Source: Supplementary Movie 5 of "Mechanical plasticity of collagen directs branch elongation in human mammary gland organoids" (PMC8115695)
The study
The authors grow branched organoids from single primary human basal mammary epithelial cells (from breast reduction tissue) in freely floating collagen type I gels. They film living organoids, with tracer beads embedded in the gel, to study how the branches and the surrounding collagen act on each other mechanically.

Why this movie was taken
It is a drug experiment. The organoid is treated with Cytochalasin D, which disrupts the actin network (10 µM in the movie description; 1 µg/ml in the methods). Single panel, greyscale, apparently transmitted light, with no colour markers visible. The small dark dots across the gel are probably the tracer beads, but no label says so. Parts of the structure are out of focus. It is not stated whether the drug was added before or at the first frame; no untreated control is shown. One frame every 10 min, 12 frames, printed clock 0 to 110 min. Scale bar 250 µm.

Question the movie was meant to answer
After actin is disrupted, do the organoid branches and the surrounding gel change position or shape, and if so where, in which direction and when?

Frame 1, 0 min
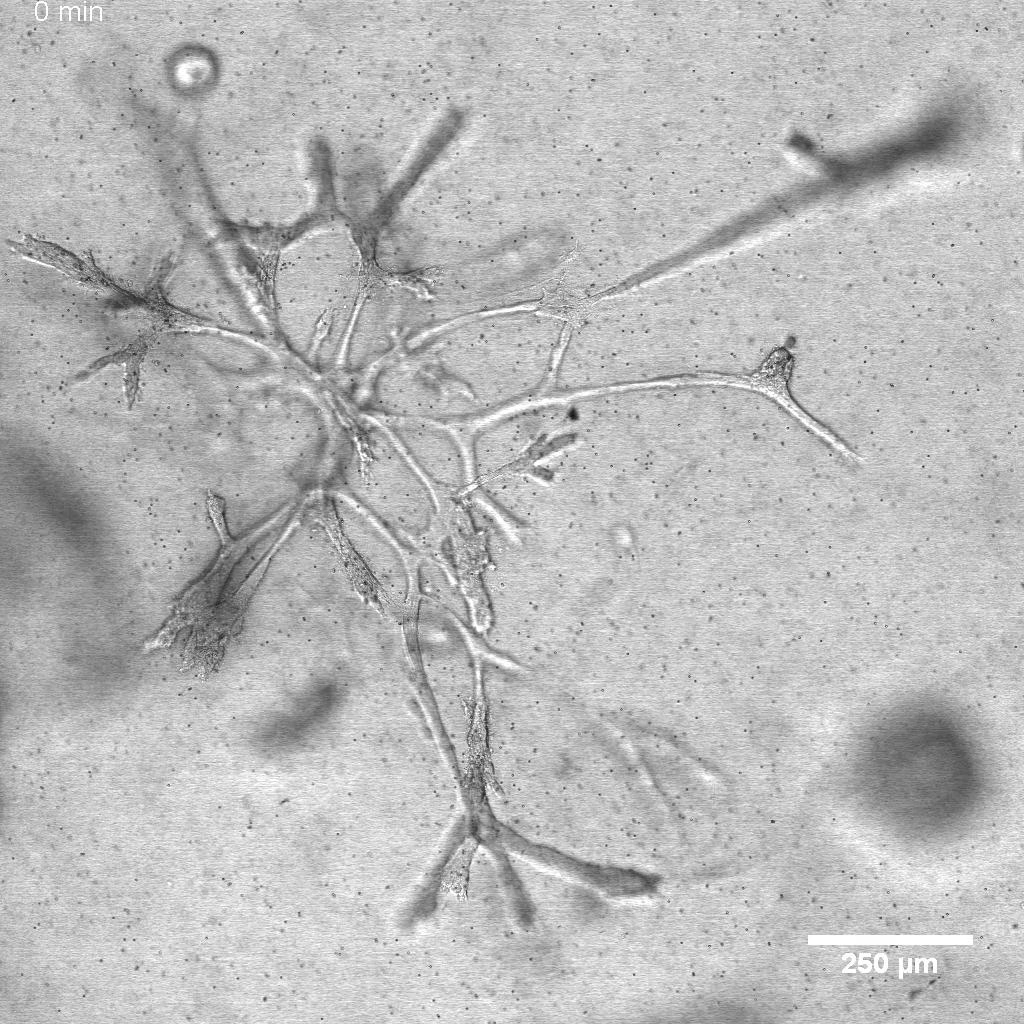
One human basal mammary epithelial cell has given rise to this organoid, a tree of slender branches spanning more than a millimetre of collagen I gel. The branches radiate from a narrow central hub and fork repeatedly; some end in rounded tips, others in splayed, ragged ends with fine points that probably are cells reaching into the matrix.

In such organoids, actin filaments and myosin II generate contractile force, which cell-cell junctions pass along the branch and integrins pass to the collagen fibres. Invading tips can thus pull on the gel, and the strained collagen pulls back. Part of that deformation springs back when the pull stops; part can remain, because fibres slip, re-bond and become aligned.

Cytochalasin D caps actin filament barbed ends and disrupts the network, so it should remove the cells' active pull. Branches and gel moving together would then reveal stored elastic strain, while an unchanged shape would point to lasting remodelling or little initial tension.

At 0 min the architecture is intact: branches are extended and continuous, without obvious rounding or fragmentation. The small dots through the gel, probably tracer beads, give reference positions. The drug may already be present, and tension cannot be read from one frame.

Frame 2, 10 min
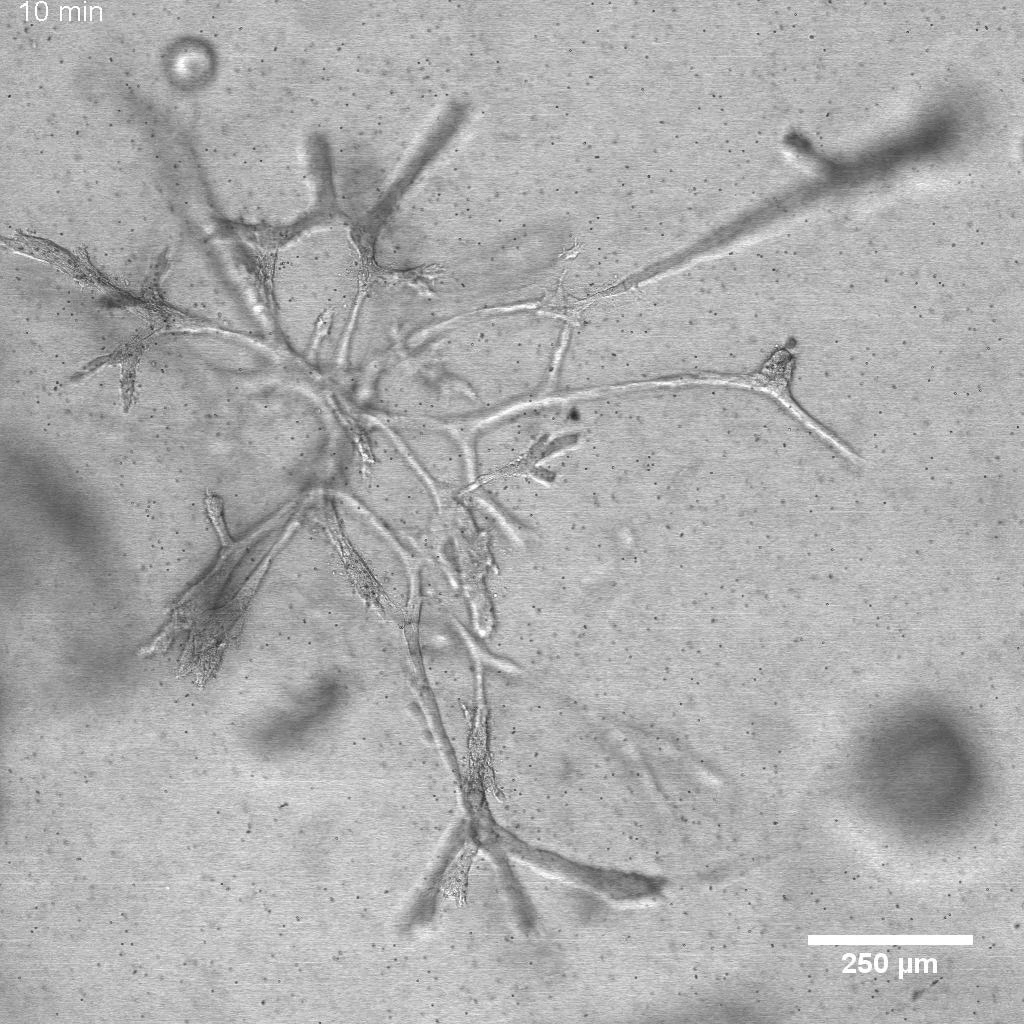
The organoid and the gel around it expand outward together, as expected if the cells are losing contractile grip on the collagen. The hub stays nearly in place. Relative to it, the ragged branch opposite the long arms shifts out by about 12 µm, the fan-like splayed branch by 9, the lower branches by 6 to 7, and the short branches near the round body by 4 to 5.

The dots in the gel, probably tracer beads, show that the matrix moves with them: beads near these branch ends go the same way by 4 to 10 µm, and the round body by 12 µm. Over the field, the in-plane area grows by about 1.5%. Tips and neighbouring beads travelling together make this passive displacement rather than crawling.

The expansion is uneven. The fork of the long arm keeps its distance from the hub, only its thin side branch moves out by about 3 µm, and the other long arm shifts about 3 µm toward the hub. Drift or a change in magnification would not give such a pattern. Probably Cytochalasin D is dismantling the actin that carries myosin pull, and strained collagen recoils and stretches the attached branches. Swelling of the floating gel could also push matrix outward, so direction alone does not settle the cause.

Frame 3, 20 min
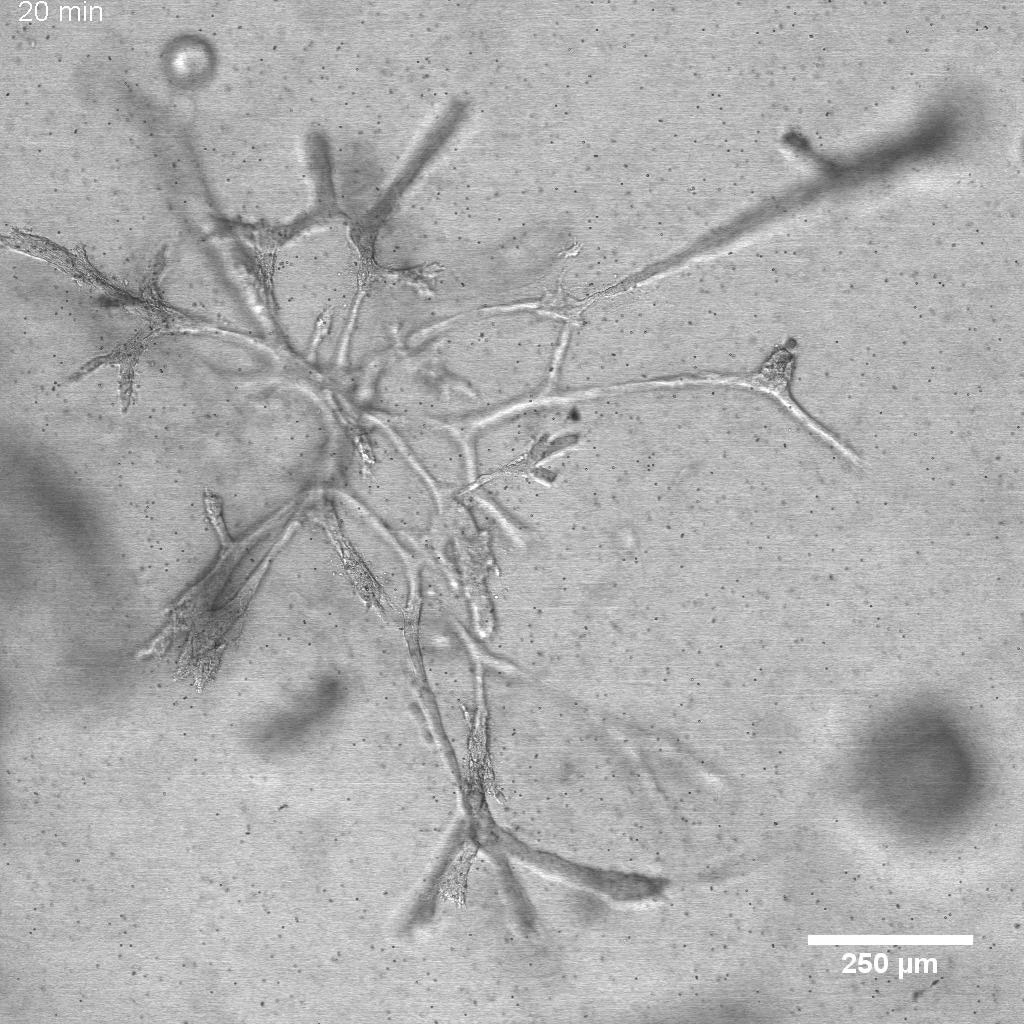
The outward relaxation continues at about a third of its first rate. The ragged branch opposite the long arms, the fan-like branch and the round body each move another 3.5 to 4 µm from the hub, and the lower branches about 2 µm. Dots in the gel, probably tracer beads, move with them, and the in-plane area grows by a further 0.5%. The fork of the long arm still keeps its distance from the hub, while the other long arm shifts another 1 to 2 µm toward it.

A fast shift followed by slower movement fits an elastic recoil of the collagen once actomyosin pull drops, then fluid and fibre rearrangement in the gel, or loss of the last cell tension as the drug takes full effect. The frames cannot separate these. Collagen gels on their own relax almost at once to a residual stress after a sudden strain (PMC7612859), which makes gradual drug action or fluid flow a reasonable guess for the slower part.

The branches stay connected and the splayed tips keep their fine points, without obvious rounding or retraction. Adhesions and junctions therefore probably still hold, and most of the branched shape does not depend on continuous actin-based pull over this time.

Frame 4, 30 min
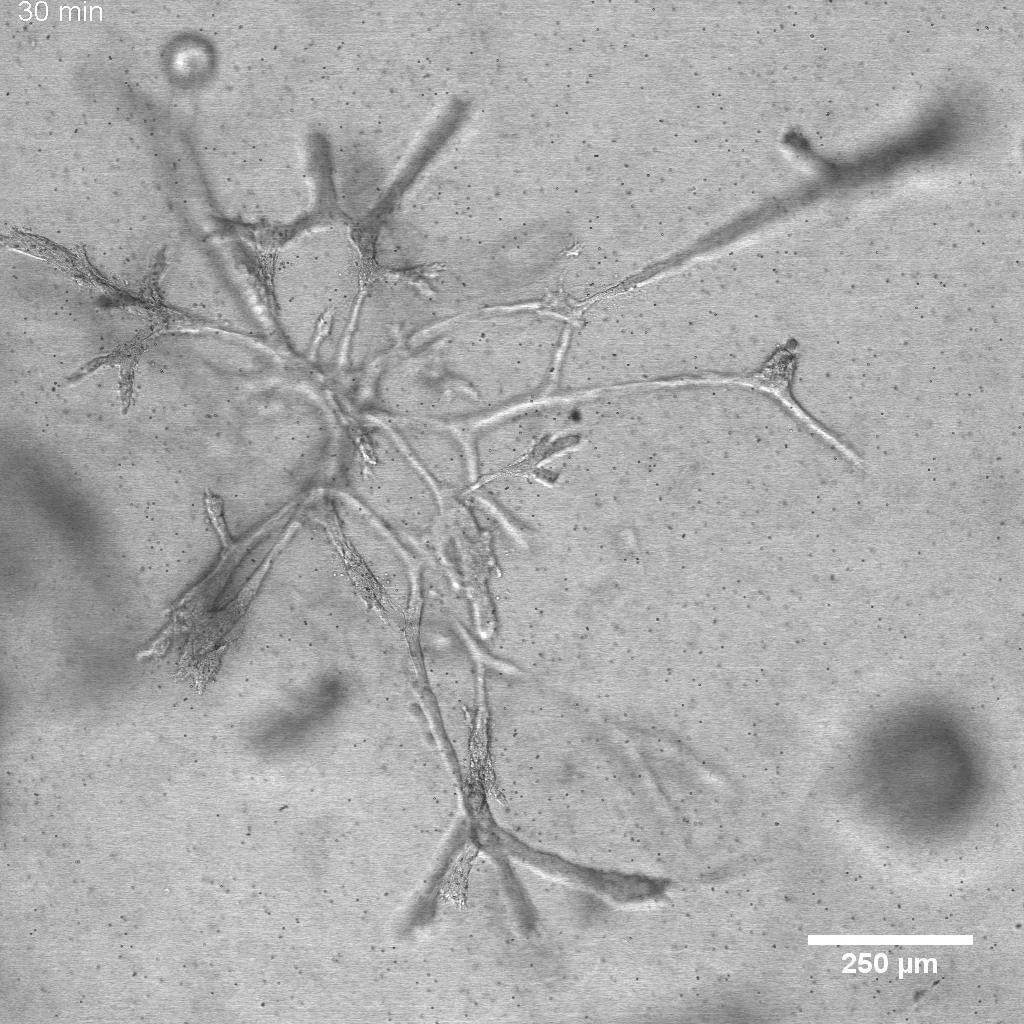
The organoid and its gel are still relaxing outward, at about half the rate of the previous interval. The ragged branch opposite the long arms, the fan-like branch and the round body move another 1.5 to 2 µm from the hub, the lower branches a little under 1 µm, and the in-plane area grows by about 0.24%. Each step is too small to be obvious by eye, but branches and dots in the gel, probably tracer beads, share the same outward pattern, so the recoil has not stopped. The fork of the long arm stays at its distance from the hub.

Steps of 1.5, 0.5 and 0.24% suggest that branches and collagen are approaching a new force balance without having reached it. A single fast elastic recoil would already be over; slow fluid flow, fibre slip or the last loss of cell tension could feed this tail.

The remaining shape is probably held by lasting collagen remodelling, cell–cell adhesion and keratin filaments, though none of these is labelled. The splayed tips keep their fine points and the branches stay continuous. Active invasion is not evident, but ten minutes is too short to show that it has been blocked.

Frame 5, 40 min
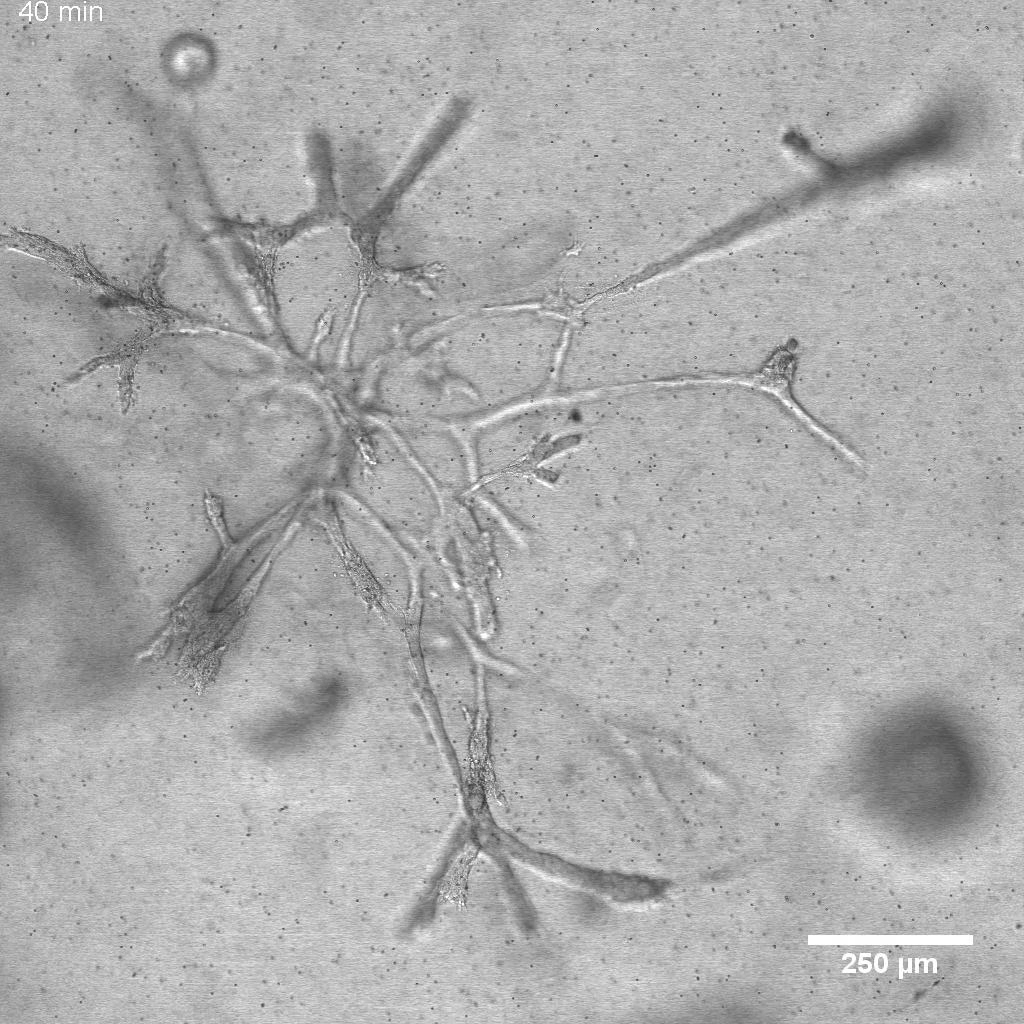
The organoid and its gel keep creeping outward, now by about 1 µm in ten minutes at the ragged branch opposite the long arms, the fan-like branch and the round body, and by about half that at the lower branches. The in-plane area grows by about 0.15%. The fork of the long arm keeps its distance from the hub, so that arm still shows no delayed recoil.

The same branches and the same gel move as before, only more slowly, so this is the tail of one relaxation rather than a new phase. Most of the quickly released strain is spent, and branches and collagen are drawing near a new force balance.

The lower branches neither spring back nor buckle, so there is no sign of contractile pull returning. The splayed cells keep their ragged outlines and the branches remain continuous, so adhesion still holds without obvious collapse. Some out-of-focus branches change slightly in sharpness, probably from a small focus or depth shift rather than remodelling; motion in depth cannot be measured here.

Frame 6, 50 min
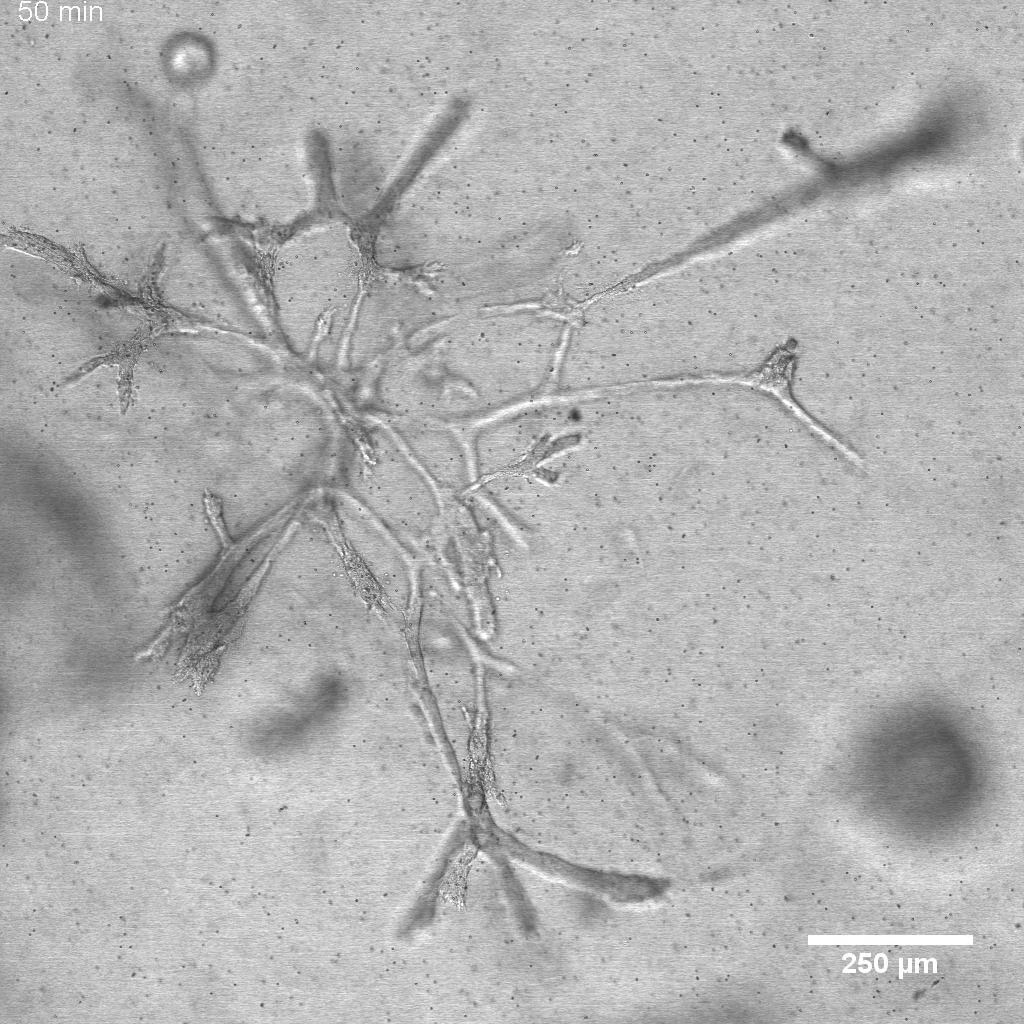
The organoid and its collagen continue the slow outward creep, by 1 to 1.5 µm at the ragged branch opposite the long arms, the short branches near the round body and that body itself. The in-plane area grows by about 0.13%, much as in the previous ten minutes.

The gel shows where the release is concentrated. Between the long arms and the lower branches, dots, probably tracer beads, move out by only about 0.2 µm, while the gel around the ragged branch moves about 1 µm. Little strain is still being released on the flank of the long arms, and more on the opposite side. Denser remodelled collagen, weaker earlier pull or a different depth could each explain such a difference.

The faint deep branches change contrast without their path moving, probably because the focus or gel depth shifted slightly. The splayed tips keep their fine points and the branches stay joined, so the remaining form probably rests on adhesion and remodelled matrix rather than continuing actin-based pull.

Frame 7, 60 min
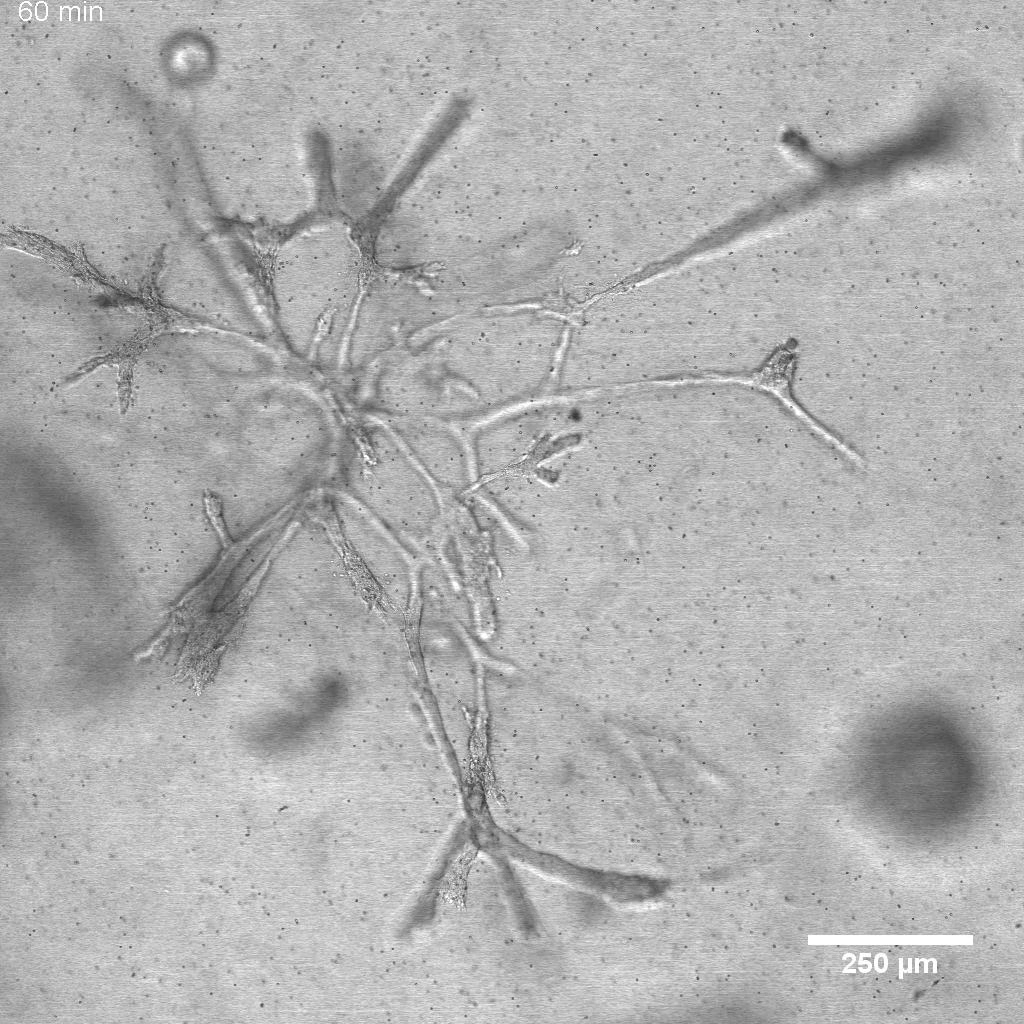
The organoid and gel are still creeping outward, though by only 0.5 to 0.7 µm at the ragged branch opposite the long arms, the fan-like branch and the round body. The in-plane area grows by about 0.08%, so the system is close to a new force balance without quite resting in it. Dots in the gel between the long arms and the lower branches, probably tracer beads, stay put within a few tenths of a micrometre.

Cells spread on flat, stiff surfaces often retract into thin, branched remnants within an hour of Cytochalasin D. These cells show no obvious collapse: the splayed ends keep their fine points and the branches stay continuous. Probably the surrounding collagen, cell adhesions, keratin filaments and microtubules hold their form, although partial drug action is also possible.

The tips have been carried along with the gel since the start, with no clear advance into it. That would fit loss of actin-driven invasion, but an hour is short for branch growth, so it remains a guess. The deep branches again change only in contrast, probably through focus.

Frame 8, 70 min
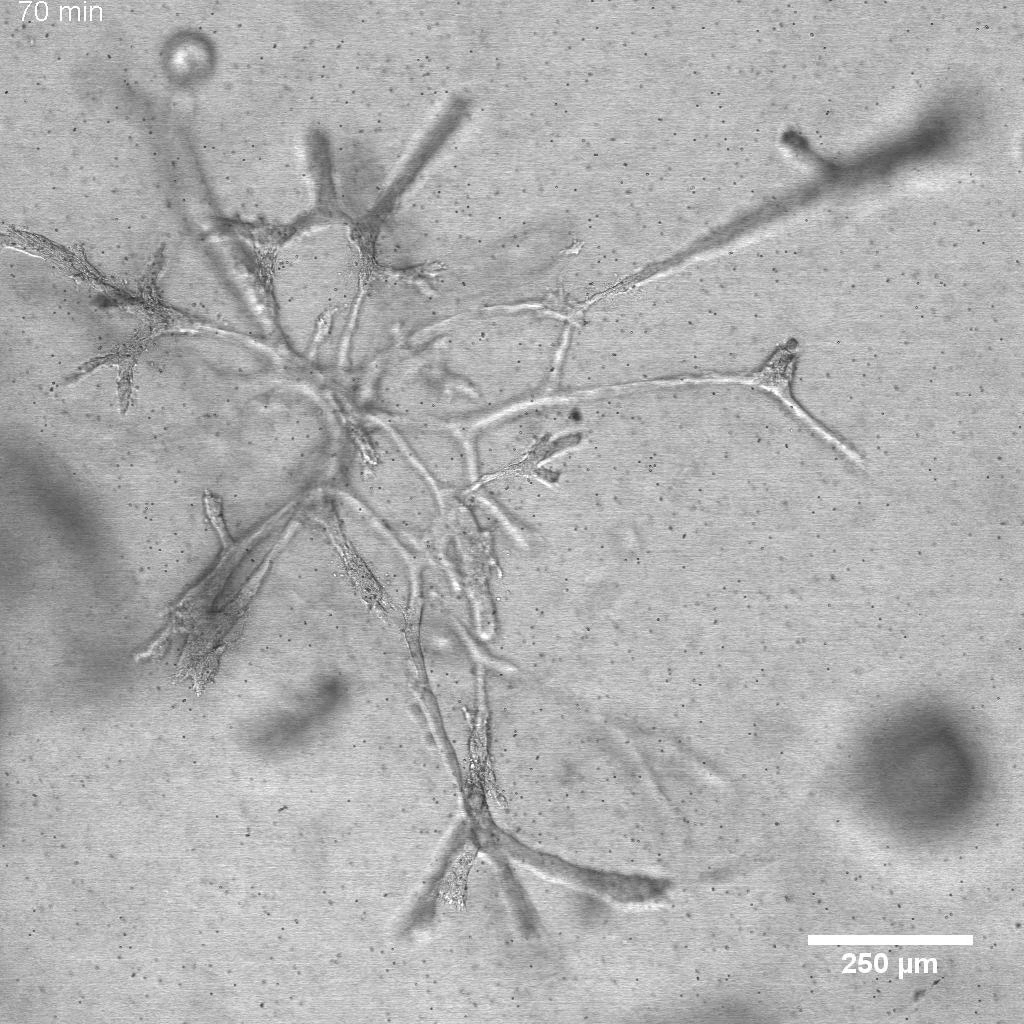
The organoid and its collagen creep outward by at most about 0.7 µm in this interval, chiefly at the fan-like branch, and the in-plane area grows by only 0.06%. On the forked long arm, the small rounded body at the tip and the thin side branch keep their positions, as do matched dots in the gel beside it, probably tracer beads, so no late recoil or renewed pull shows there.

The two long arms have responded unlike the rest. Since the first frame the fork has kept its distance from the hub to within about 1 µm, while its thin side branch and the gel beyond it have moved out by about 6 µm. The other long arm has moved about 6 µm toward the hub. The arms may have stored little strain along their length, been fixed by remodelled collagen, or tilted in depth; the movie cannot separate these.

The forked arm remains smoothly extended, without buckling. A narrow clear gap between the cell mass at its fork and the strand along the outer flank has opened gradually, perhaps because cells there have loosened slightly, although a small tilt could also show it.

